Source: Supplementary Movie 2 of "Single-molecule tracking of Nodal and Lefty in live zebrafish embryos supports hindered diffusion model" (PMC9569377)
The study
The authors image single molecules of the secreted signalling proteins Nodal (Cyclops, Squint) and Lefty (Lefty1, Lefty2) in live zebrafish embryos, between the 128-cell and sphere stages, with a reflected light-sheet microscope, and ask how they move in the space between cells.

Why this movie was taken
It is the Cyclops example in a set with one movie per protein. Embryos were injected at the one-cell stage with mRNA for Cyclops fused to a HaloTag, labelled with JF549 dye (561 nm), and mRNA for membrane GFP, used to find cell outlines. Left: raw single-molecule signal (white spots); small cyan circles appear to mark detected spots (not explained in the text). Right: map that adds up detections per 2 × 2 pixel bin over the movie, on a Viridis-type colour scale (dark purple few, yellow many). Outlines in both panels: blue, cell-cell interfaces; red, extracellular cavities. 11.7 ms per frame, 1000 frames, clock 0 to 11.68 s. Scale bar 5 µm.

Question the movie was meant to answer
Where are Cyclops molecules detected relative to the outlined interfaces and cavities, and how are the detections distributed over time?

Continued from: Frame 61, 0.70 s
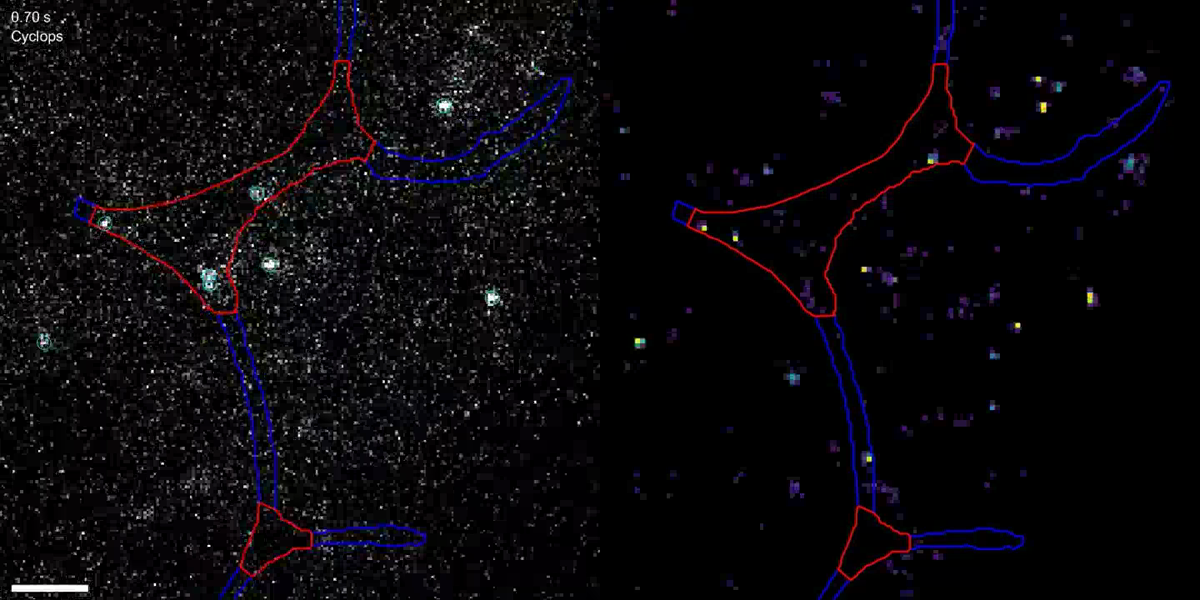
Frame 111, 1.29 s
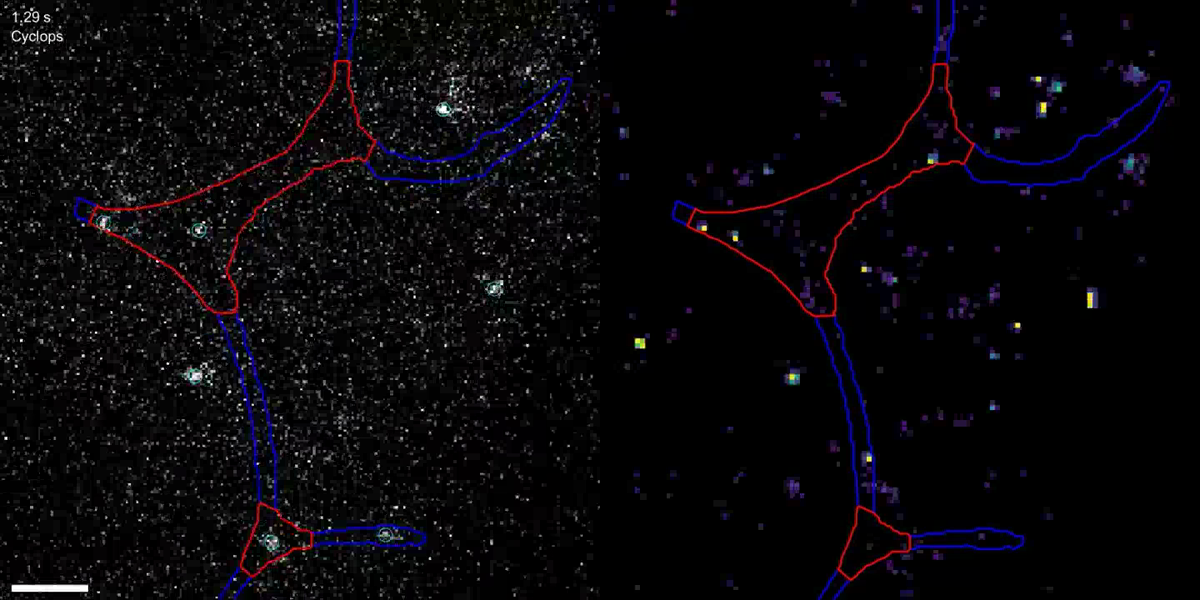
Cyclops is now retained mainly at one extracellular site, with mobile molecules passing through. At the narrow corner of the large cavity, the outer molecule is missed at 1.08 s but returns in place, supporting blinking while bound. Its inner partner is detected again at about 0.74, 0.91 and 1.24 s, at less than half its earlier brightness, so Cyclops has not simply left that site: one of two molecules may have bleached, or one may have moved partly out of focus. The long-interface and arm molecules have not returned, so release or bleaching is likelier there. Signal at the cavity's lower tip blurs and clears by 0.89 s, two molecules briefly visit the junction with the curved interface at about 1.03 to 1.10 s, and others newly appear in the lumen, the small cavity and its side interface.

Inside cells, the recurrent site beside the cavity lights up to 0.91 s and once more at 1.15 s, while a site left of the long interface is reoccupied and stays bright for about 0.3 s or more. In the cell on the cavity's right, a persistent spot hovers within about 0.3 µm, mainly along one axis, which elongates its peak on the map. That fits a molecule confined in a vesicle or on a membrane, with no net transport.

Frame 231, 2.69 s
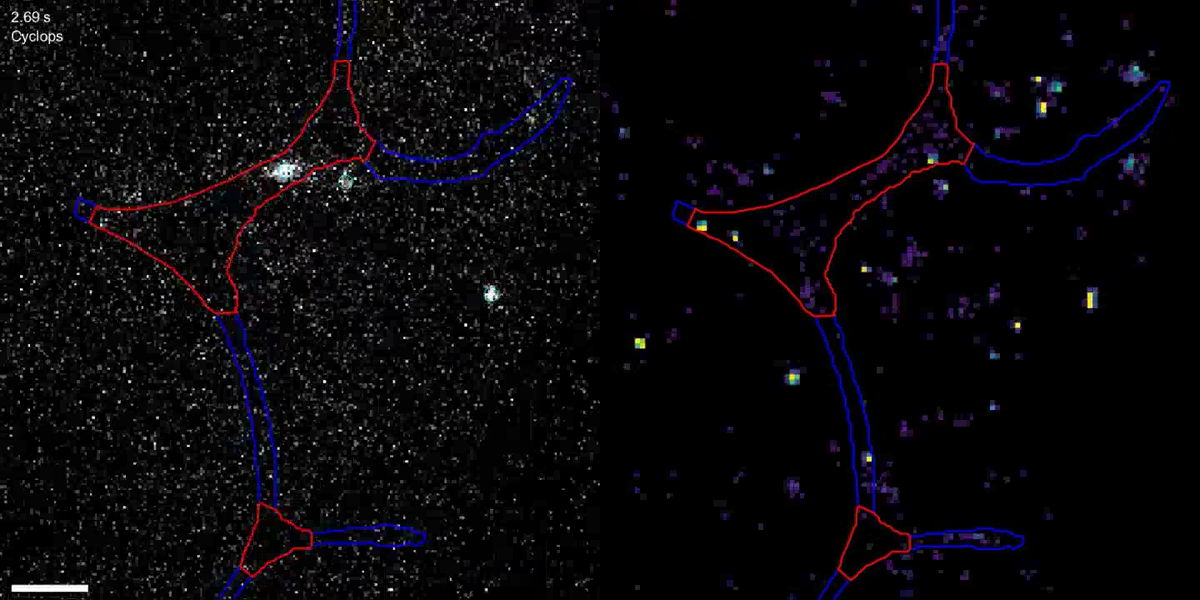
Cyclops now moves through the cavity arm near the curved interface. Detections there change place between sightings, and the map fills the arm with scattered single counts rather than one peak. In the small cavity's side interface, Cyclops is followed from 1.29 to about 1.47 s: it shifts about a micrometre per 23 ms, pauses for roughly 50 ms, then shifts again, with two bright overlapping spots by 1.45 s and one near the small cavity at 1.75 s. That is slowed, stop-and-go movement along the gap, by one molecule or a few, and it leaves counts strung along the interface. At 2.69 s a brighter, elongated signal lies against the arm's wall, perhaps several molecules or one moving.

The narrow-corner molecule keeps its position through the whole interval, with frequent short dips below detection and slightly lower brightness than before, as expected for blinking while bound. The inner corner site is dark from about 1.4 s.

In the cell bordering the arm, Cyclops appears about 2 µm inside the wall at 1.31 s and is mostly held there from 2.22 s, perhaps in an endocytic vesicle. In the cell above the cavity, a bright molecule crosses about 3 µm in some 50 ms at 1.6 s, so cells hold mobile Cyclops too. The spot left of the long interface hovers in place and is last seen at 1.83 s, while the right-hand cell's spot stays confined.

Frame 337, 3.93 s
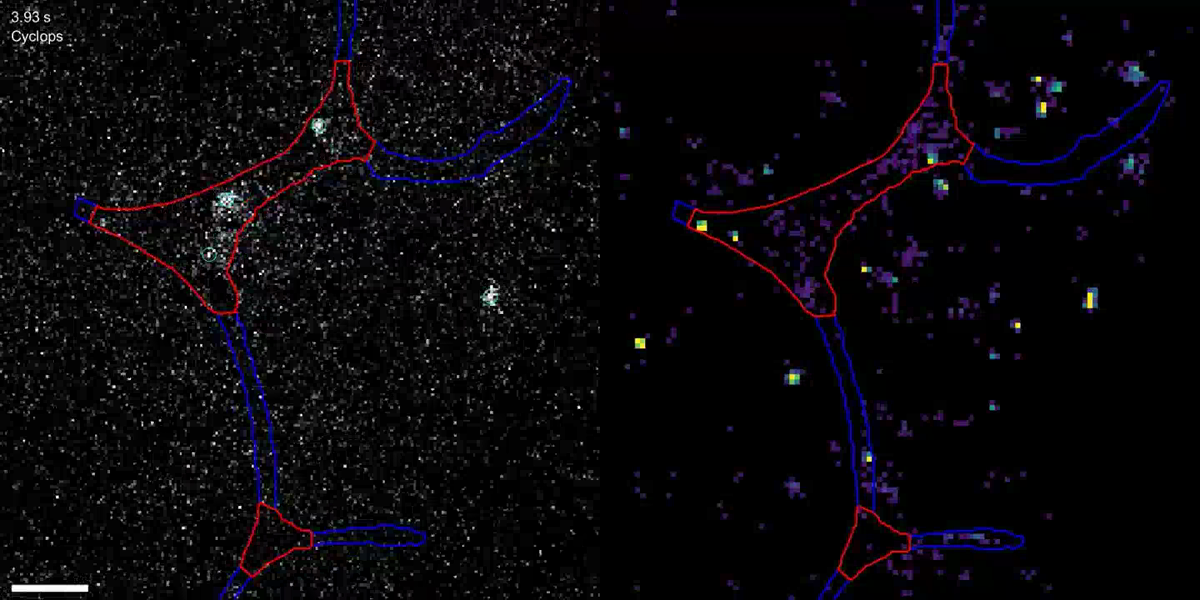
Cyclops now passes through the large cavity as a mostly mobile population, but one molecule also settles there. From about 3.0 s, signal is held in the arm just off its lower wall, within about half a micrometre of the site vacated at 0.56 s, and it is still there at 3.9 s. A second occupation so close by hints at a favoured binding place, though chance is possible with so few events. Elsewhere movement dominates. The signal against the arm's wall is compact and about 1 µm farther along at 2.90 s, then gone by 3.09 s; slowed movement or a second molecule would explain this. A broad signal fills part of the arm at 3.72 s, and by 3.93 s Cyclops lies in the arm and at two places in the lumen. The map's low counts now spread through the arm and lumen, while the outlined interfaces gain few.

The narrow-corner molecule remains at its site throughout, with dips below detection of a quarter of a second at most. One bound molecule blinking explains this more simply than repeated rebinding.

Inside cells, Cyclops flickers again at the site inside the arm's wall, where its map peak strengthens. The right-hand cell's spot stays put throughout, which favours confinement, probably in a vesicle.

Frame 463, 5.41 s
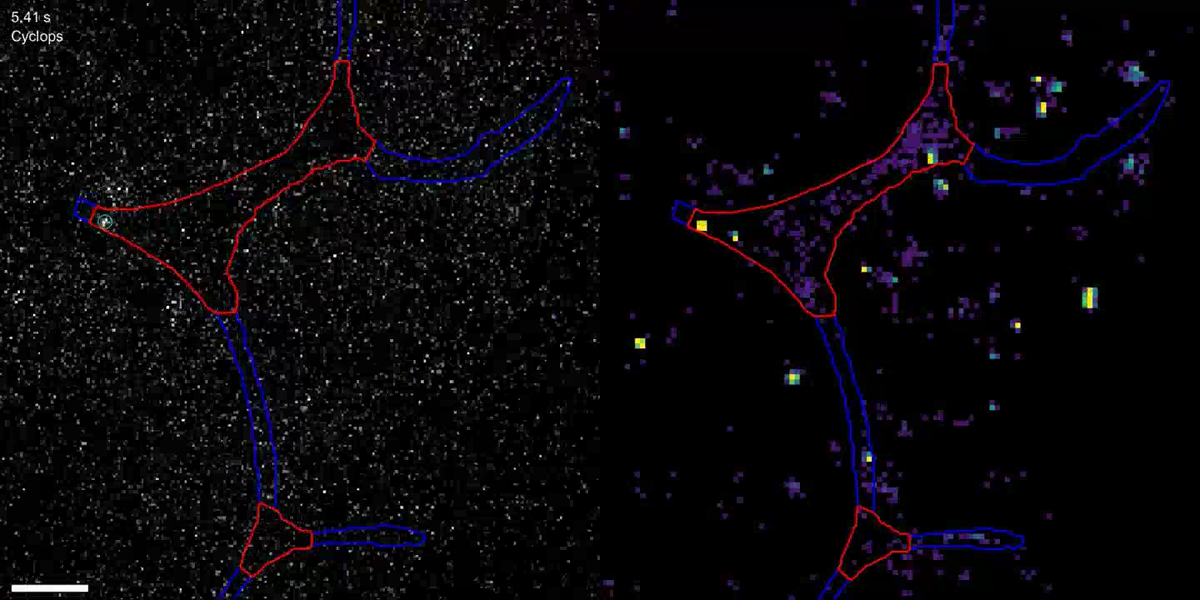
Mobile Cyclops keeps crossing the large cavity and then thins out. A haze lies at the lower tip at 4.17 s, a broad, uneven signal fills the inner part of the arm at 4.42 s, and a blurred molecule lies low in the lumen at 4.68 s; after that only single, brief sightings occur there. The small cavity is visited too, from 4.35 to 4.5 s, by Cyclops that is still for one step and then about 2 µm away. The map's low counts now link arm and lumen without new strong peaks, as expected for transient visits by mobile ligand. The molecule held in the arm is gone by about 4.2 s, after roughly 1.2 s at its site.

In the right-hand cell, Cyclops holds its site to about 5.2 s and is then gone. After seconds in place, bleaching is likely, though vesicle movement out of focus would look the same. Few of the initial intracellular molecules remain detectable, so bleaching probably explains much of the overall decline, and the sparser signal need not mean less Cyclops.

The narrow-corner molecule is detected again and again in this interval at an unchanged position, with no long dark period, which favours continuous binding with blinking.

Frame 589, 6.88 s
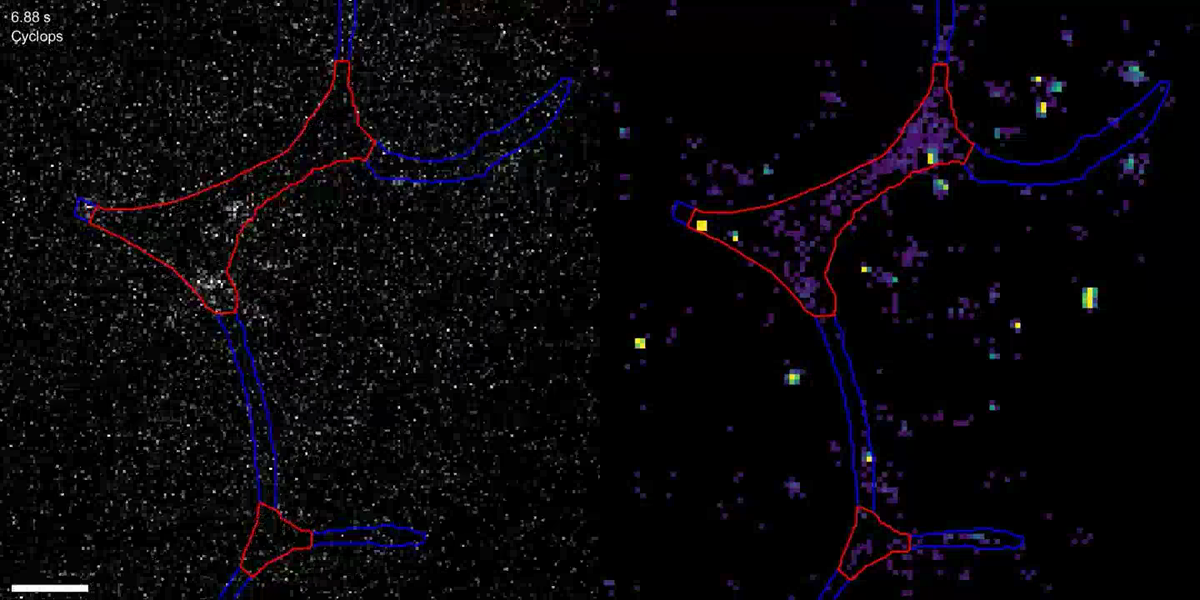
Cyclops is now seen mostly as mobile ligand in the cavities, while the intracellular molecules stay largely dark. The main event is a run of sightings in the arm near the curved interface, from about 5.5 to 6.1 s: Cyclops is detected in many of the sampled frames, each time a micrometre or more from the last, and at 5.90 to 5.99 s it is bright and broad at the arm's upper end, by the mouth of the interface above. One or a few molecules roaming the arm would do this, since its walls keep ligand near the focal plane; a small cluster is also possible. Two molecules are detected in turn in the small cavity at about 6.3 s. At 6.88 s blurred signals lie near the inner wall and above the lower tip of the large cavity. Neither is marked as a detection, so the map probably undercounts moving ligand.

New map counts fall mainly in the arm and the small cavity, and intracellular peaks barely change. Stationary molecules would bleach in the light sheet, whereas diffusion can bring in fresh labelled Cyclops from outside it, which probably explains the contrast.

At the narrow corner, Cyclops dims to roughly half from about 5.7 s but is still detected at 5.87, 6.08 and 6.5 s in the same place.

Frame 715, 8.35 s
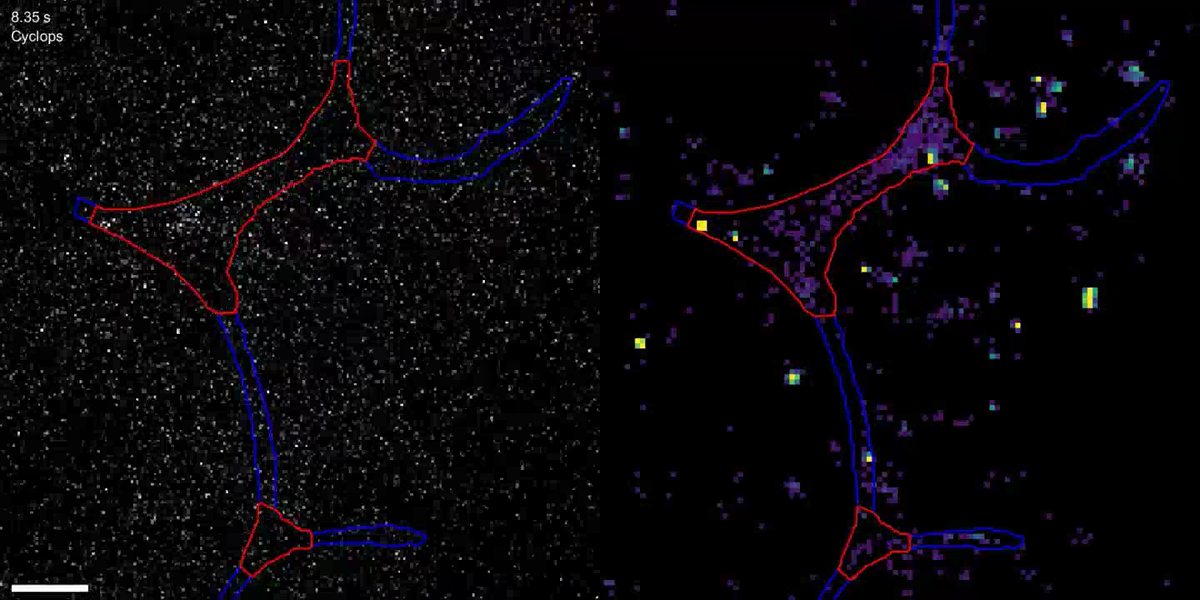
Mobile Cyclops keeps passing through both cavities, and fresh Cyclops now appears inside a neighbouring cell too. At 7.11 s two hazes lie in the large cavity's lumen, one near the inner wall. Both are gone by 7.37 s, and another haze appears toward the narrow corner at 8.35 s, as expected for molecules moving during the exposure or lying slightly out of focus. A molecule detected at the arm's upper wall at 7.63 s is gone by 7.86 s, so any binding there was brief. At about 7.68 s a bright signal fills the end of the small cavity by its side interface and is displaced by 7.74 s.

In the cell beside the long interface, a bright, irregular signal stays within about 1 µm from 7.83 to 7.95 s, then disappears. It is probably several molecules, perhaps in a vesicle crossing the focal plane, though an aggregate is possible. The map gains scattered low counts here and near the inner wall, so my contrast between replenished cavities and dark cells was too sharp: intracellular Cyclops also includes a mobile fraction.

The narrow-corner site still carries a dim, fixed signal, detected at 7.48 and 7.83 s. It is centred on the original position, so a molecule remains bound there or the site has been refilled.

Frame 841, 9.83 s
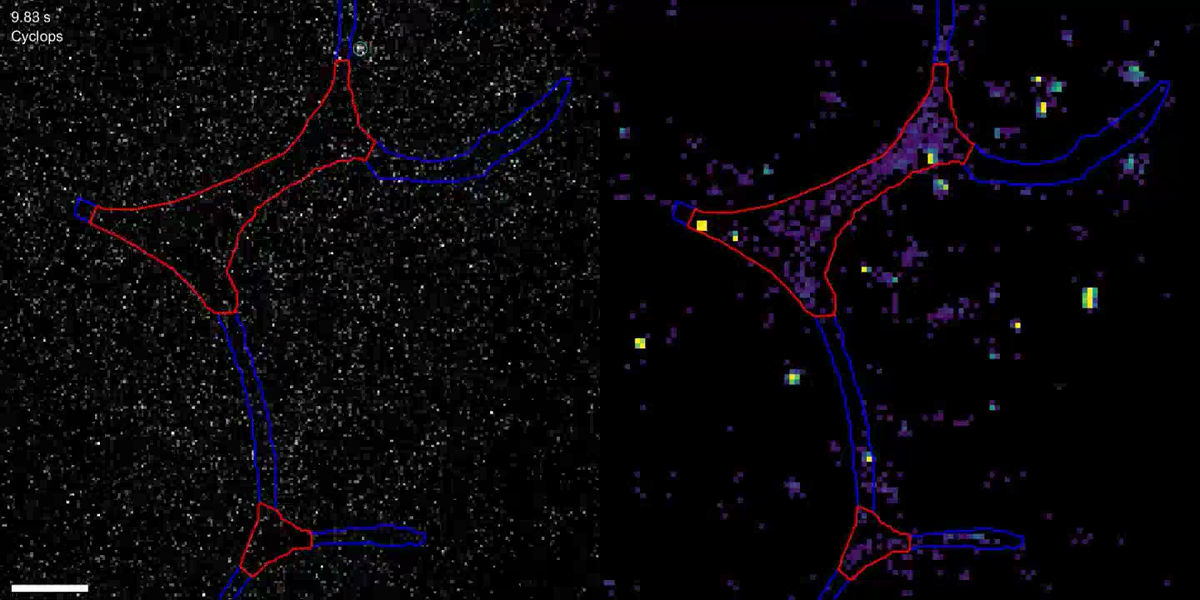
Cyclops still reaches both the cavities and the narrow gaps between cells, but no new long-lived site forms. In the small cavity's side interface, a bright signal is seen in three successive sampled frames, 8.82 to 8.87 s, displaced about 2 µm along the gap and back, then is gone by 9.08 s. One molecule running along the interface would do this, as would two; the membranes confine it to a line, which probably helps keep it in view. At 9.83 s another molecule is detected at the edge of the interface above the large cavity, on or just inside the flanking cell's membrane, too recently to tell whether it is bound.

In the large cavity, Cyclops is detected in the lumen several times between 8.5 and 8.8 s, a micrometre or more apart, and hazes lie near the lower tip at 8.61 s and toward the narrow corner at 8.85 and 9.34 s, as expected for passing mobile ligand. The narrow-corner site keeps its dim fixed signal and is detected at about 8.43 and 8.56 s, at roughly a third of its initial brightness. The map gains only a few low counts, and its intracellular peaks barely change, consistent with bleaching of the molecules that built them.

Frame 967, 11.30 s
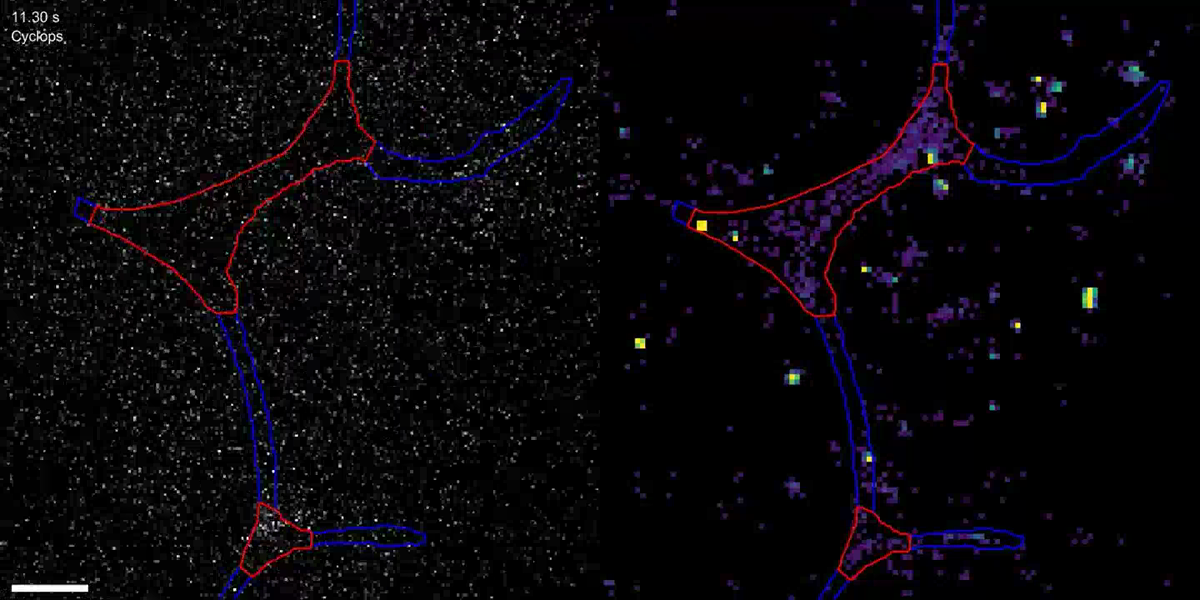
Cyclops is still sampling every compartment here, but mostly as short-lived sightings that leave few new counts on the map. The clearest event is in the curved interface, which had held almost no Cyclops: a bright signal lies near its cavity end at 10.55 s, is not seen at 10.58 to 10.62 s, and returns at 10.65 s stretched along the gap over nearly 3 µm. One molecule leaving and re-entering focus, or two or more in succession, would explain it, and it shows that Cyclops can enter this interface.

Elsewhere, the molecule at the edge of the interface above the large cavity is gone by 10.06 s. Hazes appear in the cell beyond the narrow corner, in the small cavity at 10.32 s, and along the arm's wall and inside the cell beside the long interface at 10.58 s, as expected for moving or out-of-focus ligand, although the intracellular ones could be vesicles crossing the focal plane. At 10.81 s a molecule is detected within the long interface, just below the cavity, and is lost by 11.04 s.

At the narrow corner, the dim fixed signal has almost faded into the background by about 10 to 10.5 s, so the last of the bound molecules has probably bleached or left. At 11.30 s haze again occupies the small cavity, consistent with continued supply of mobile Cyclops.

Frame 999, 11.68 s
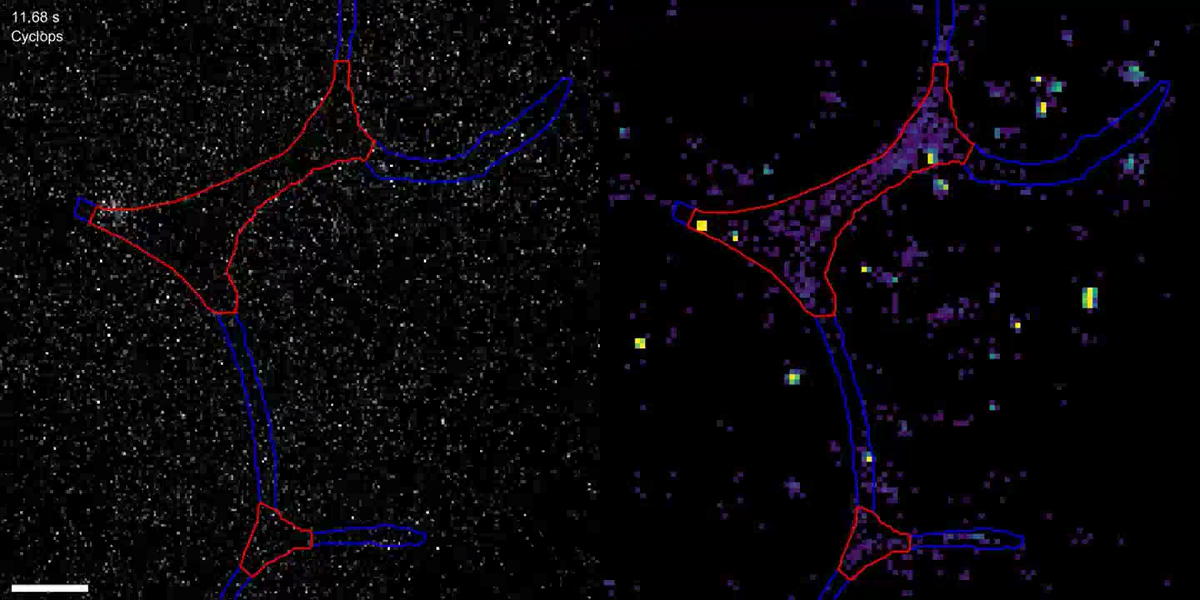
Cyclops ends the movie as it has been for seconds, passing through the cavities without settling. The haze in the small cavity is gone by 11.37 s, when faint signal appears in the large cavity's arm. Molecules are detected along the arm at 11.39 and 11.42 s, about 1 µm apart, then at 11.51 s about 2.5 µm away by the upper wall, and at 11.56 s nearly 4 µm from there, with haze nearer the wall at 11.61 s. One molecule moving almost freely and passing in and out of focus could do this, as could several. By 11.68 s haze lies near the narrow-corner site, more than 10 µm away; even free diffusion would hardly cover that in about 0.1 s, so it is probably a different molecule. Its blur gives no evidence of rebinding.

The final map keeps both behaviours: scattered low counts over nearly half of the large cavity's area, much of the small cavity and its side interface, from mobile ligand, and a few strong peaks from long-held molecules at the narrow corner, in the arm, in the long interface and inside cells. The colour scale saturates after about 20 detections in a bin, so these peaks understate how long the longest-held molecules stayed. Because bleaching and blur lower later counts, the map is not a direct measure of Cyclops concentration.

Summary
Early zebrafish blastoderm cells, probably all making tagged Cyclops, meet at narrow interfaces and enclose cavities into which the ligand is released. At 0 s, most detected Cyclops lies inside cells, probably partly in vesicles. Outside, four molecules hold position: a pair at the large cavity's narrow corner, one in the cavity arm near the curved interface for about 0.56 s, and one low in the long interface, lost in a single step after 0.51 s. They are probably bound to membrane or matrix. The inner corner molecule dims at about 0.7 s and is gone by 1.4 s; signal at the outer site stays within about 0.1 µm of its start, blinking and dimming, until it fades at about 10 s. From 3.0 to 4.2 s Cyclops is again held close to the earlier arm site. Other molecules move: one shifts about 2 µm along the interface above the cavity between 0.14 and 0.23 s, another moves stop-and-go in the small cavity's side interface from 1.29 s. Brief, often blurred visits fill both cavities while most intracellular spots go dark within seconds. The field haze halves in the first 0.2 s while a held molecule keeps its brightness, so bleaching probably drives much of this decline.

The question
The movie answers this partly. By number, nearly two thirds of detections lie within cells, nearly a third in the large cavity (over a third of these from one corner site) and about one in twenty in interfaces. By area the order differs: at 11.68 s the map has counts over nearly half of the large cavity, the small cavity and its side interface, about a quarter of the long interface, under a tenth of the curved interface and only 3 to 6% of the cell bodies. In time, about half of all detections fall in the first 1.3 s and nearly nine tenths before 5.4 s. Strong peaks mark a few long-held molecules, and the colour scale saturates there; low scattered counts mark mobile ligand. Bleaching and missed blurred molecules mean counts are neither concentrations nor numbers of molecules. One field cannot establish typical Cyclops behaviour, and the matching Squint and Lefty2 examples also show both cavity filling and fixed peaks.

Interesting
First, the narrow-corner signal outlasted every other held molecule, at a fixed position for almost 10 s with only short dips. A single bound, blinking molecule is the simplest reading, but a few molecules sharing a site, exchange, or a fixed bright particle would also fit. Confidence in binding is moderate. Compare unlabelled embryos and fixed samples, then image with labelled Oep or receptors, or after heparan sulphate removal.

Second, interfaces differ: Cyclops repeatedly entered the small cavity's side interface, but the larger curved interface stayed nearly empty until a bright visit at 10.55 to 10.65 s. Gap width, adhesion or local binding could control entry. I am moderately sure of the difference here, but not its cause; chance and focus could contribute. Test with inert secreted HaloTag and gap-width measurements.

Third, unusually bright signals appeared in the arm at 5.90 s, inside a cell at 7.83 to 7.95 s and in the curved interface at 10.55 s. Cyclops may sometimes travel in multi-molecule packets or vesicles. Confidence is low; aggregates or overlap are possible. Test with two-colour Cyclops, vesicle markers and secretion or endocytosis blockers.

